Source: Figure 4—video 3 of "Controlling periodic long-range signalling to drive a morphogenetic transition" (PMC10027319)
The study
The authors image starved Dictyostelium cells, which relay cAMP signals to one another in waves, and ask how the signalling centre sets the properties of those waves.

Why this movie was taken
It is the second repeat of a recording around a rotating wave, chosen live 5–6 h after starvation. AX3 cells on agar express Flamindo2 (cAMP reporter, dimmer when internal cAMP is high) and H2B-mCherry (nuclei, for tracking). No perturbation. Left: raw images. Middle: quantified signalling state of single cells (red high cAMP, blue low). Right: signalling phase (white inactive, red activating, black maximally activated, blue deactivating). White line: spiral curve fitted to maximally activated cells. Crosses: axis of rotation (curve origin) and spiral tip. The bottom row is a zoom of the top row and adds the tip's track. Clock h:min:s, 00:03:10 to 01:59:55; distinct frames about 15 s apart, judging from the clock. Scale bars 100 µm.

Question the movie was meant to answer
How do the spiral tip's path and rotation, the shape of the fitted curve and the arrangement of the cells behave over about 2 h, and does any of them change?

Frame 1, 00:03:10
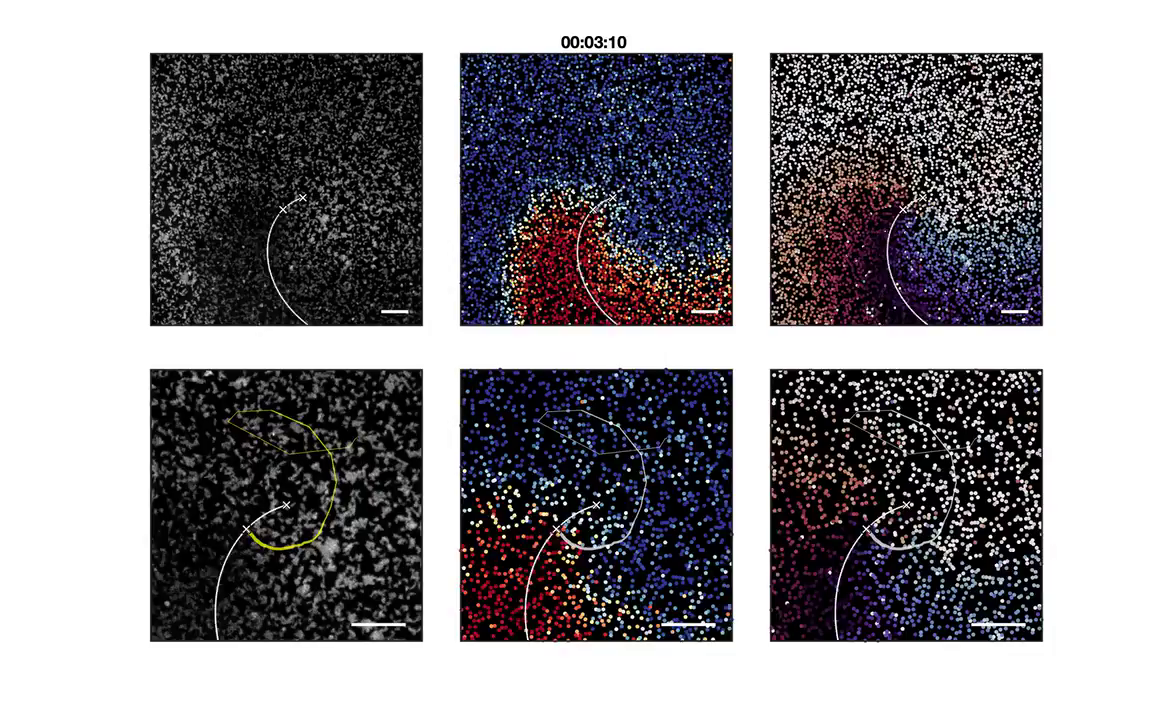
Starved Dictyostelium cells form an excitable sheet. From other work, extracellular cAMP binds the receptor cAR1 and drives adenylyl cyclase A. The cell secretes new cAMP that excites its neighbours, then adapts and is briefly refractory while phosphodiesterase clears the signal. A wave with a free end curls around that end, because the cells just behind it cannot yet fire again, so it can re-excite the same cells without a pacemaker cell. Each passing wave also draws cells up the cAMP gradient, so the signal rearranges the cells that carry it. The movie asks whether the rotation and the cell pattern change together.

At this moment the population already sustains a rotating wave but has not aggregated: nuclei are spread almost evenly, with no streams, mound or cleared centre. A broad band of cells has high cAMP, matching dim Flamindo2 in the raw image. Activating cells lie on one side of the fitted crest and deactivating cells on the other, so the wave should be sweeping clockwise into resting cells. Its arm is only gently curved. The tip sits roughly 90 µm from the fitted axis, and its recent track is a wide, irregular loop some 200 µm or more across, suggesting a large core that is not yet settled.

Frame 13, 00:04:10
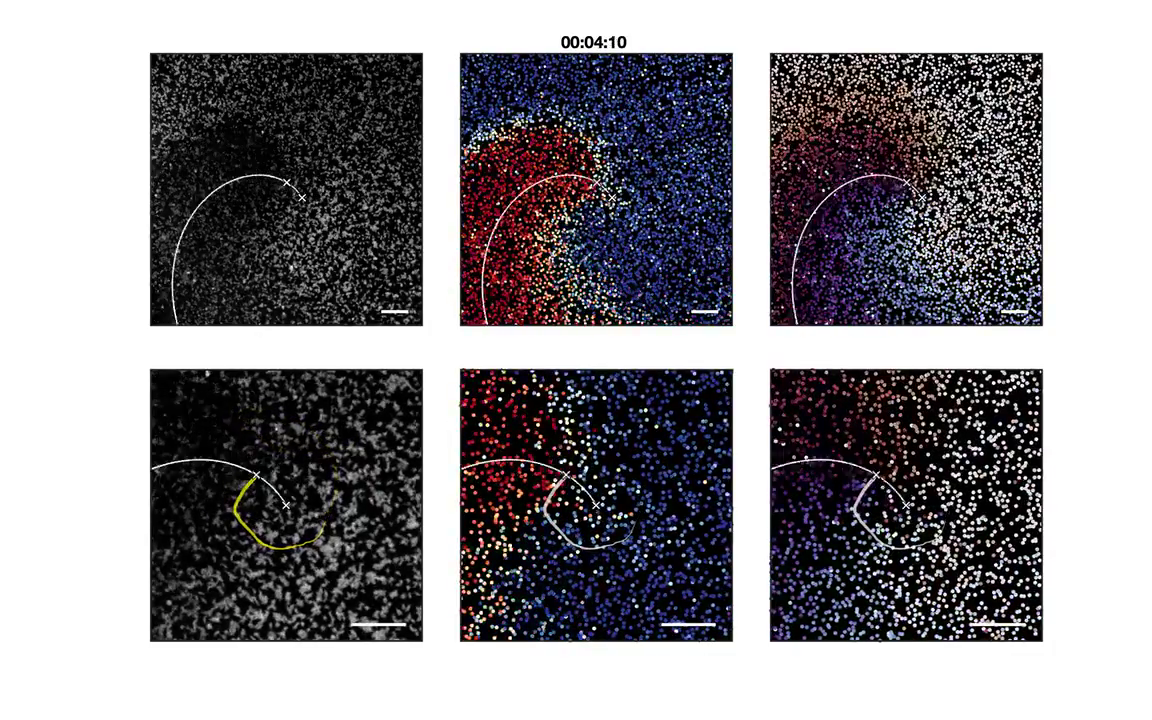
The cAMP wave has turned clockwise, confirming the direction inferred earlier. It does so by recruiting fresh cells, not by carrying cells along. Resting cells ahead of the arm have activated, and the high-cAMP front has advanced roughly 250 µm in a minute, far faster than amoebae crawl (about 10 µm/min in other work). Meanwhile the nuclei remain evenly scattered. Cells behind the crest have dropped to low cAMP, probably through adaptation of cAR1–adenylyl cyclase signalling and breakdown of cAMP, which should leave them briefly refractory and force the free end to keep bending round them.

The tip moved about 75° around a stationary fitted axis, staying some 80–90 µm away. If that pace held, one turn would take around 5 min, but a fraction of a turn is weak evidence. Its newest path is a tighter, slightly kinked arc than the older loop, whose trace has faded, so the core may be settling. The arm now curves round more visibly, although the changing view of it makes tightening uncertain.

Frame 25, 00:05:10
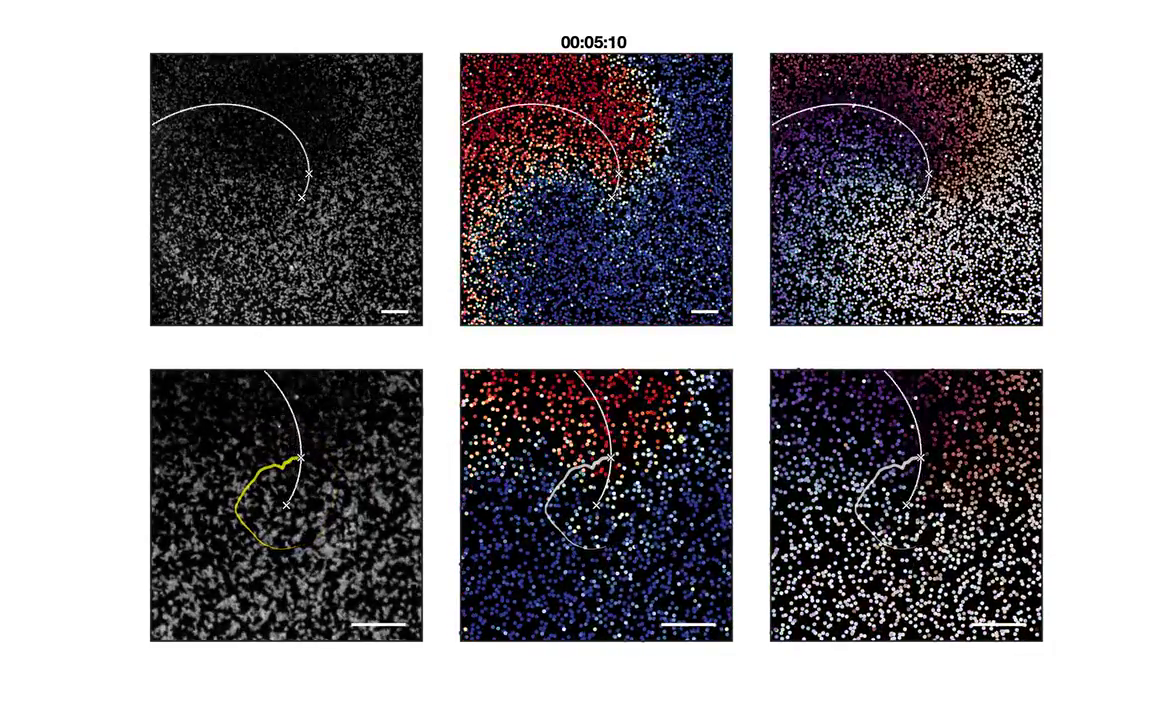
The cAMP wave keeps circulating by relay, recruiting resting cells ahead of the tip while those behind it shut down. Activating cells now occupy territory that was inactive a minute ago, and the high-cAMP front has pushed about another 250 µm through it. On the opposite side, cells that were still high or deactivating have fallen to low cAMP and mostly returned to the inactive phase. They are probably regaining excitability as receptors de-adapt and phosphodiesterase clears cAMP, though inactive does not prove excitable.

The tip swept about 60° clockwise, for roughly 140° in two minutes, so the estimate of 5–6 min per turn holds. It slowed and made a jagged dip around 04:40–04:55 before moving on, staying roughly 75–90 µm from the fixed axis. Patchy relay among scattered cells could cause this, as could noise in fitting the curve. Cells around the axis show mixed, intermediate cAMP, consistent with weak activation in the core. Nuclei remain evenly spread, so there is no visible aggregation yet.

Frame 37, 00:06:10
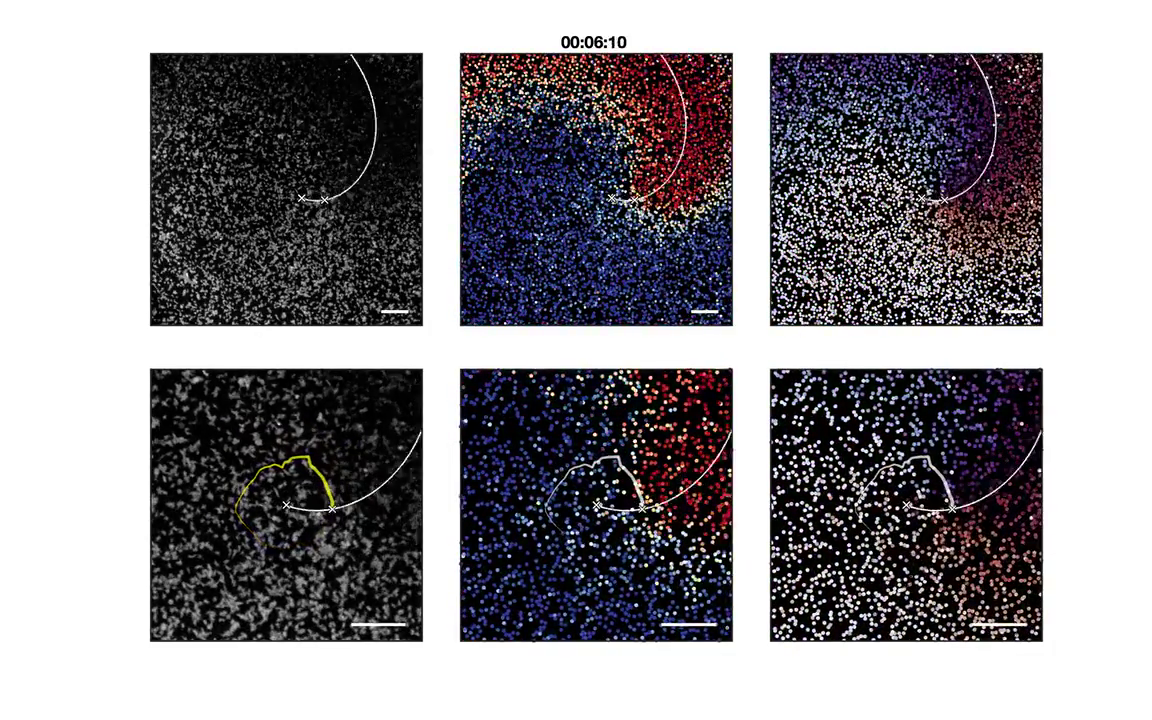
The wave's free end keeps pivoting because the four signalling phases meet around it: inactive cells at the core, activating cells just ahead, then maximally activated and deactivating cells along the inner arm. That meeting point is a phase singularity, where relay can turn but never passes as a full pulse. Behind the arm, low cAMP has spread roughly 250 µm through cells that were high a minute ago, and many are again inactive. This fits receptor adaptation and cAMP breakdown, though neither is measured here.

The tip swept about 75° clockwise, fastest around 05:40–05:55. Three minutes now add up to roughly 210°, favouring about 5 min per turn. After a sharp corner near 05:25, it ran almost straight for some 100 µm, yet remained 80–90 µm from the fixed axis. The core is therefore stable in radius but uneven in path, probably reflecting patchy relay or fitting noise. Nuclei remain scattered, with no visible aggregation.

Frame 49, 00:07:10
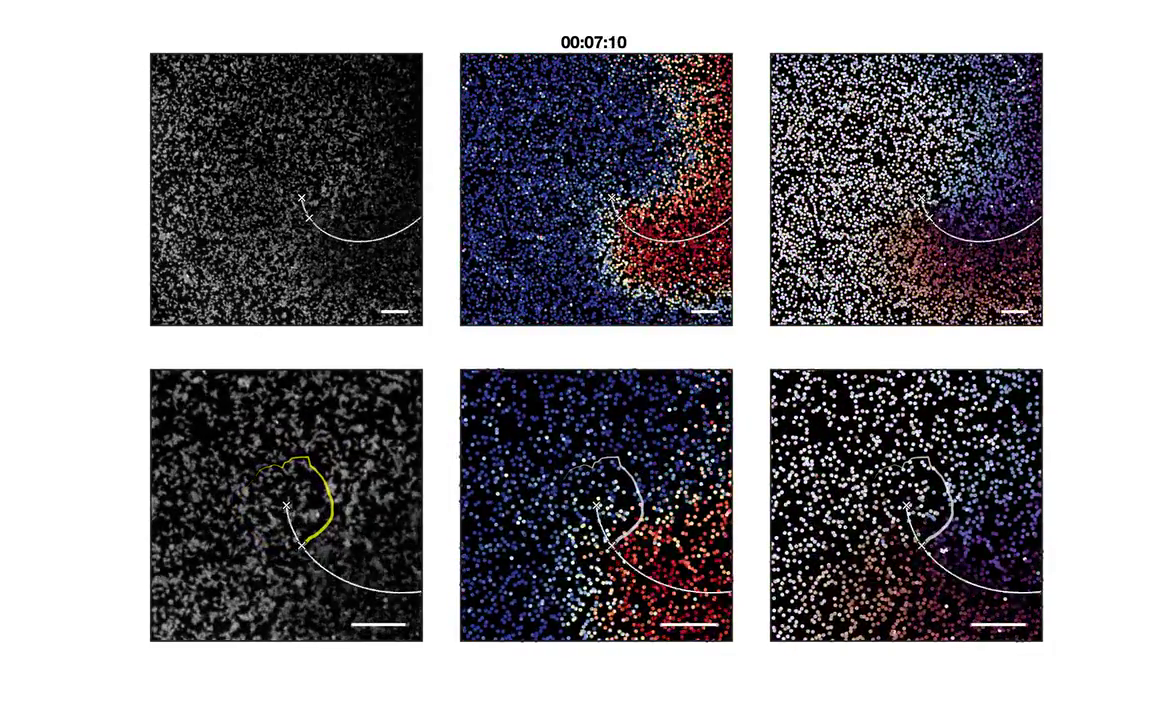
Cells on the next side of the core have now been recruited in turn. Those that were inactive a minute ago are activating or near maximal, and the high-cAMP front has moved about 250–300 µm, again much faster than cells could crawl. On the far side of the core, the last high-cAMP cells from the trailing part of the arm have fallen to low cAMP, and most are back in the inactive phase. This recovery is what lets the same wave find excitable cells when it comes round again, although their excitability is not measured here.

The tip swept about 65° clockwise at a fairly steady rate, perhaps slowing slightly at the end. The running total is roughly 275° in four minutes, still just over 5 min per turn. It stayed about 80 µm from the fixed axis and traced a smooth arc, so the earlier corners look like local irregularities or fitting noise. Many cells inside the loop remain at low or intermediate cAMP, consistent with weak activation in the core. Nuclei are still evenly scattered.

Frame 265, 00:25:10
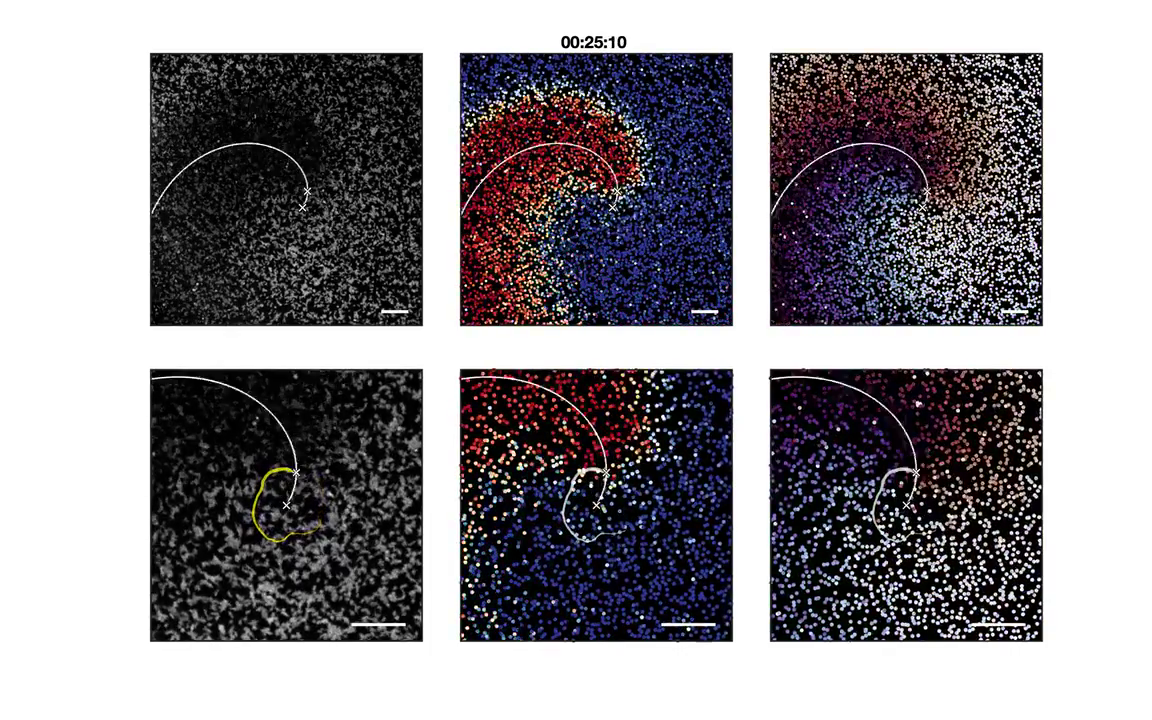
The cAMP wave has kept re-exciting the same cell population for 18 min, with no sign of break-up, and it now pivots on a smaller, more compact core. The tip lies about 60–70 µm from the axis, down from roughly 75–90 µm, and its latest track nearly closes into a loop about 125–135 µm across. One turn now takes about 4.8 min, against about 5.3 min before, and the shortening has been gradual rather than a jump. At matching orientations the arm is also more strongly curved: cells some 370 µm out now lag those 80 µm out by about 55° of a turn, up from about 35°.

A smaller core and quicker turn would fit cells recovering excitability sooner, perhaps as cAMP pulses strengthen expression of signalling genes, but neither is measured. Nuclei remain broadly scattered, without a mound, streams or clear ring, so the wave has tightened before any obvious rearrangement. The axis itself has drifted about 40 µm through the population, so the wave is not anchored to a particular group of cells.

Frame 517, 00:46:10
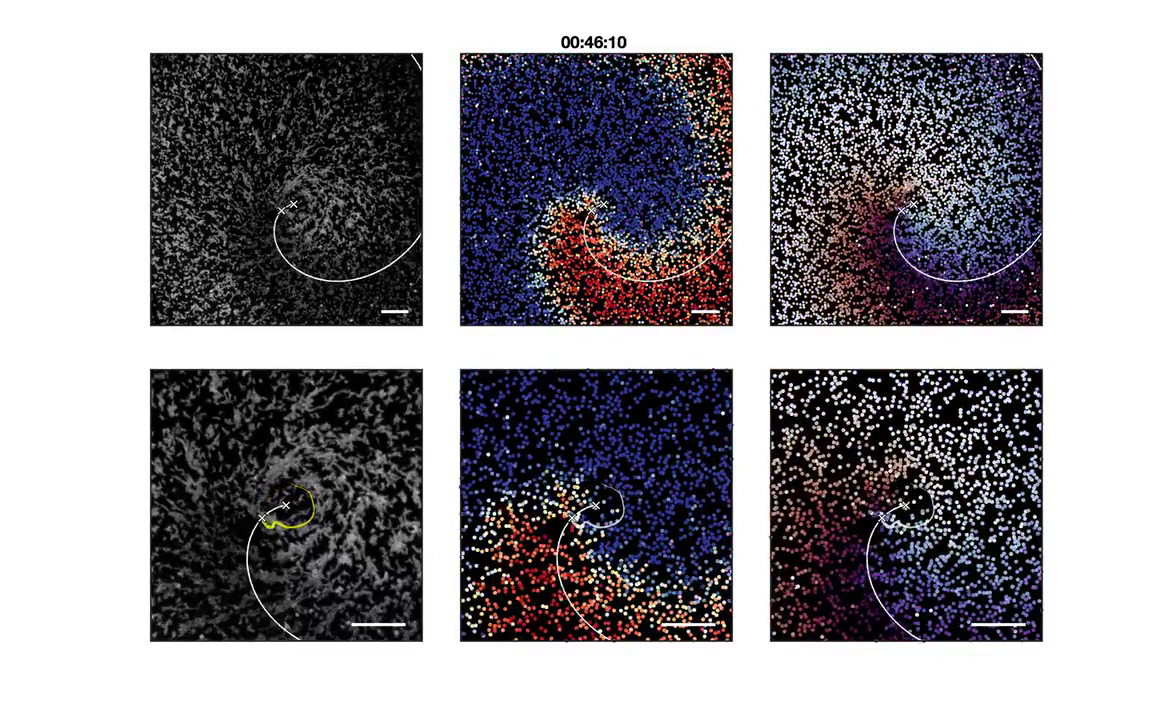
The rotating wave has tightened again, and the cells that carry it are now starting to reorganise around its core. The tip lies about 45–50 µm from the axis, down from 60–70 µm, and its track is a loop roughly 80–95 µm across. One turn takes about 4.3–4.4 min, only about a tenth faster than before. At matching orientations the arm now wraps much more closely round the core, so the curvature has increased more clearly than the rotation rate.

Near the core, many cells have become elongated and lie in curved, concentric bands around a darker centre, an incipient ring. Further out, some point toward the core. The nuclei confirm that this is a real gathering of cells and not just a swing in Flamindo2: 40–80 µm from the axis they are now nearly twice as dense as inside that zone and somewhat denser than farther out, whereas earlier they were even. The centre is no emptier than it was, so cells have collected round the core rather than left it. This fits repeated chemotaxis toward each arriving front.

The wave began tightening before this pattern appeared, so a ring probably did not start the change. It could now reinforce it by concentrating relaying cells around the tip.

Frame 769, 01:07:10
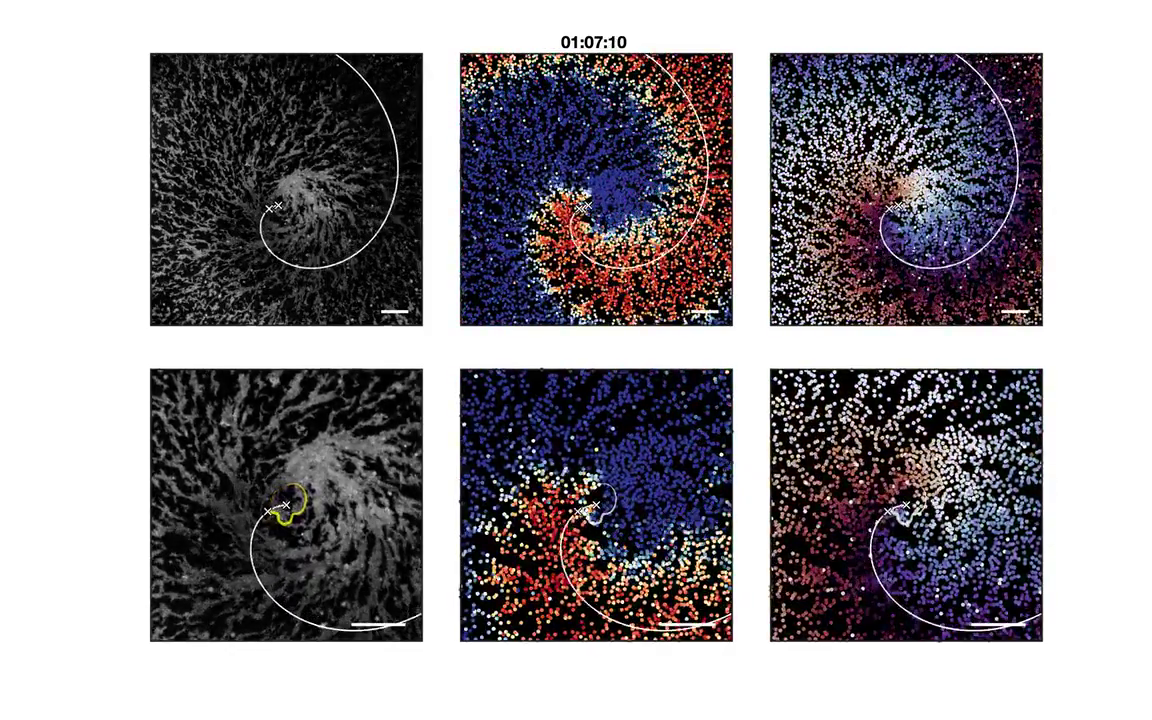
The wave and the cells carrying it have tightened together, and aggregation is now under way. Cells far from the core have joined into narrow, roughly radial chains, an early form of streams, fitting repeated chemotaxis toward each incoming front. Nearer the core they bend into a dense crescent, visible in the nuclei too, beside a small cell-poor gap where the tip circulates. The ring is thus one-sided and incomplete.

The tip lies about 35 µm from the axis, down from 45–50 µm, on an irregular loop roughly 70–75 µm across. At a similar orientation, the arm wraps more tightly, while one turn takes about 4.05 min, down from 4.3–4.4. The axis has drifted about 60 µm.

The crescent activates as the arm sweeps through it, then shuts off, so rotation still drives the signal, with no sign of a separate pacemaker. Crowding probably strengthens local relay, letting the tip turn more sharply and attract further cells. This feedback is plausible, but tightening and crowding are only correlated here.

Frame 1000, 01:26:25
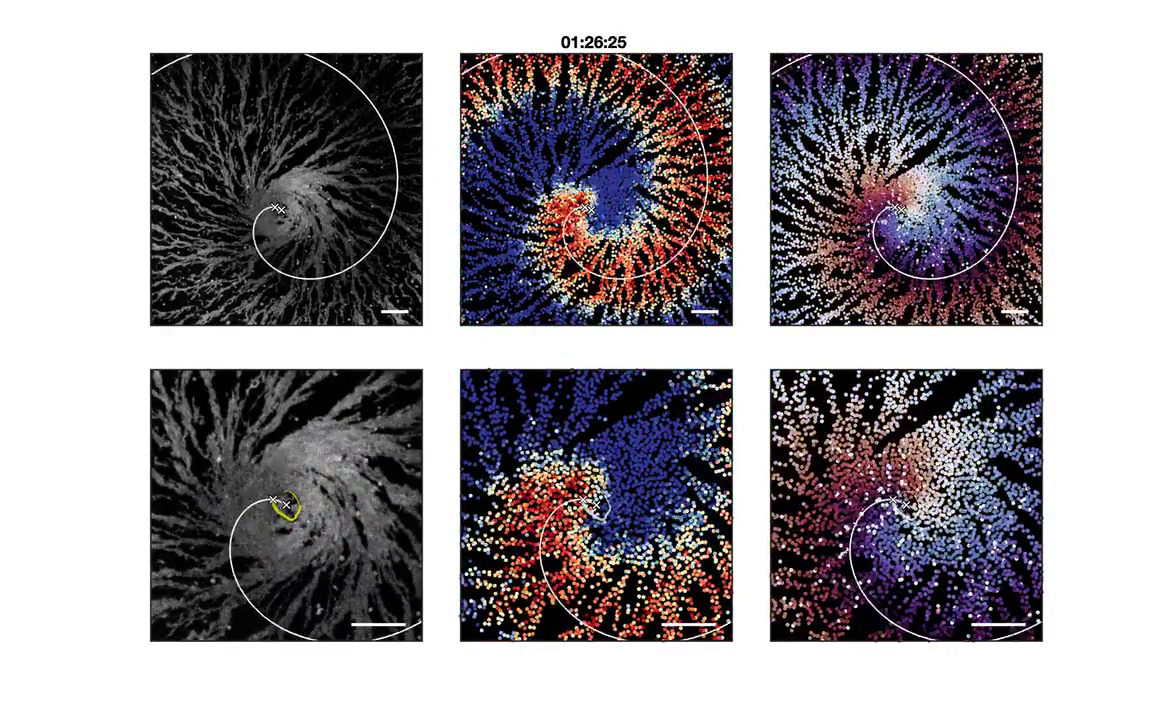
The aggregate is closing into a rotating ring, and its wave now turns clearly faster. Cells have drained from the gaps between the chains into thicker, branched streams that bend as they enter a dense collar. Nuclei now pack the formerly sparse side of the core too, so the crescent is becoming a ring around a small hole, though its outer part is still lopsided.

The tip stays close to this hole, about 25–30 µm from the axis on a smoother, rounder loop roughly 55 µm across. One turn takes about 3.75 min, down from 4.05, and the arm wraps further around the core at a similar orientation. The axis has moved only about 20 µm.

High cAMP still crosses neighbouring streams in register, so secreted cAMP probably diffuses across the gaps. Denser relay near the hole, with faster recovery, could let the front turn more tightly and return sooner. More frequent pulses might then draw cells inward, supporting the proposed feedback, but recovery time is not measured and causality remains untested.

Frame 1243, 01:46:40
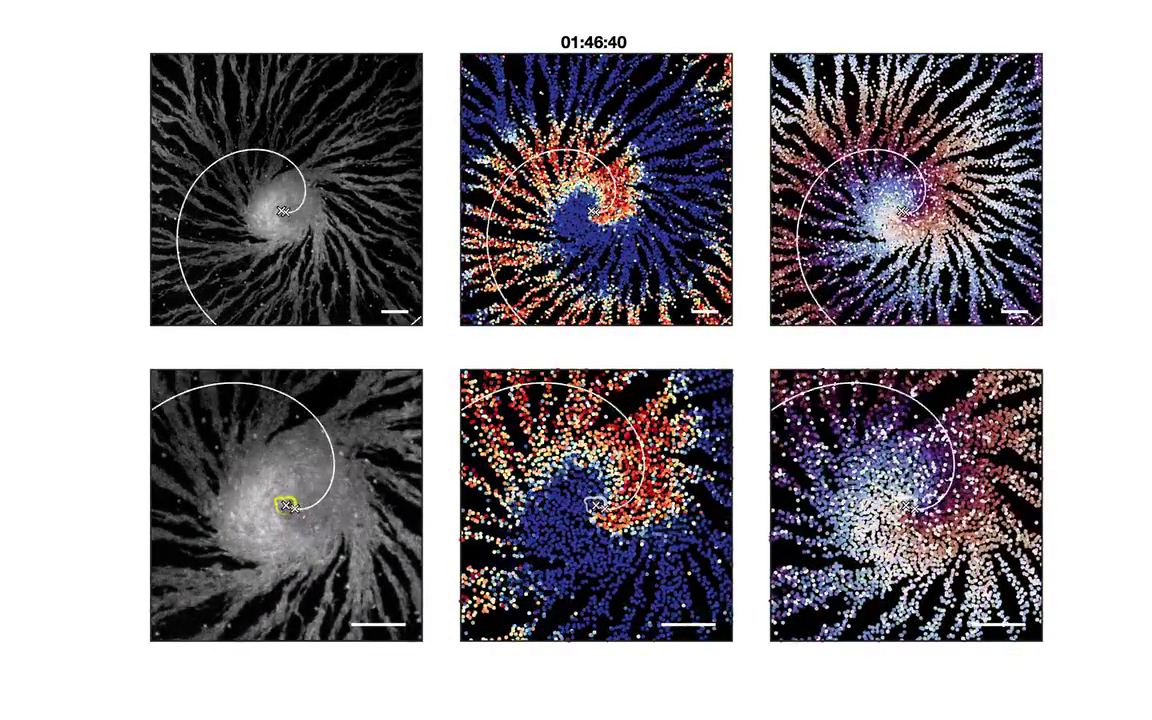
The ring of cells has closed into a compact collar, and the spiral's core has shrunk again, but the rotation has barely quickened. Cells have drained further into thick streams separated by wide empty gaps. The streams now enter a collar roughly 250 µm across that surrounds the core more evenly, leaving little of the earlier hole. The bright side of the collar moves with the low-cAMP phase, so its apparent lopsidedness partly reports Flamindo2, not cell density.

The tip circulates about 20 µm from the axis, down from 25–30 µm, on a loop about 40 µm across. The arm is only slightly tighter at matching orientations, one turn still takes about 3.7 min, and the axis has hardly moved. The tip therefore covers a shorter path more slowly. Recovery of excitability probably now limits the period, while sharper curvature slows the front; neither is measured. This weakens a simple feedback in which each contraction yields faster pulses, although steady pulses can still draw cells inward.

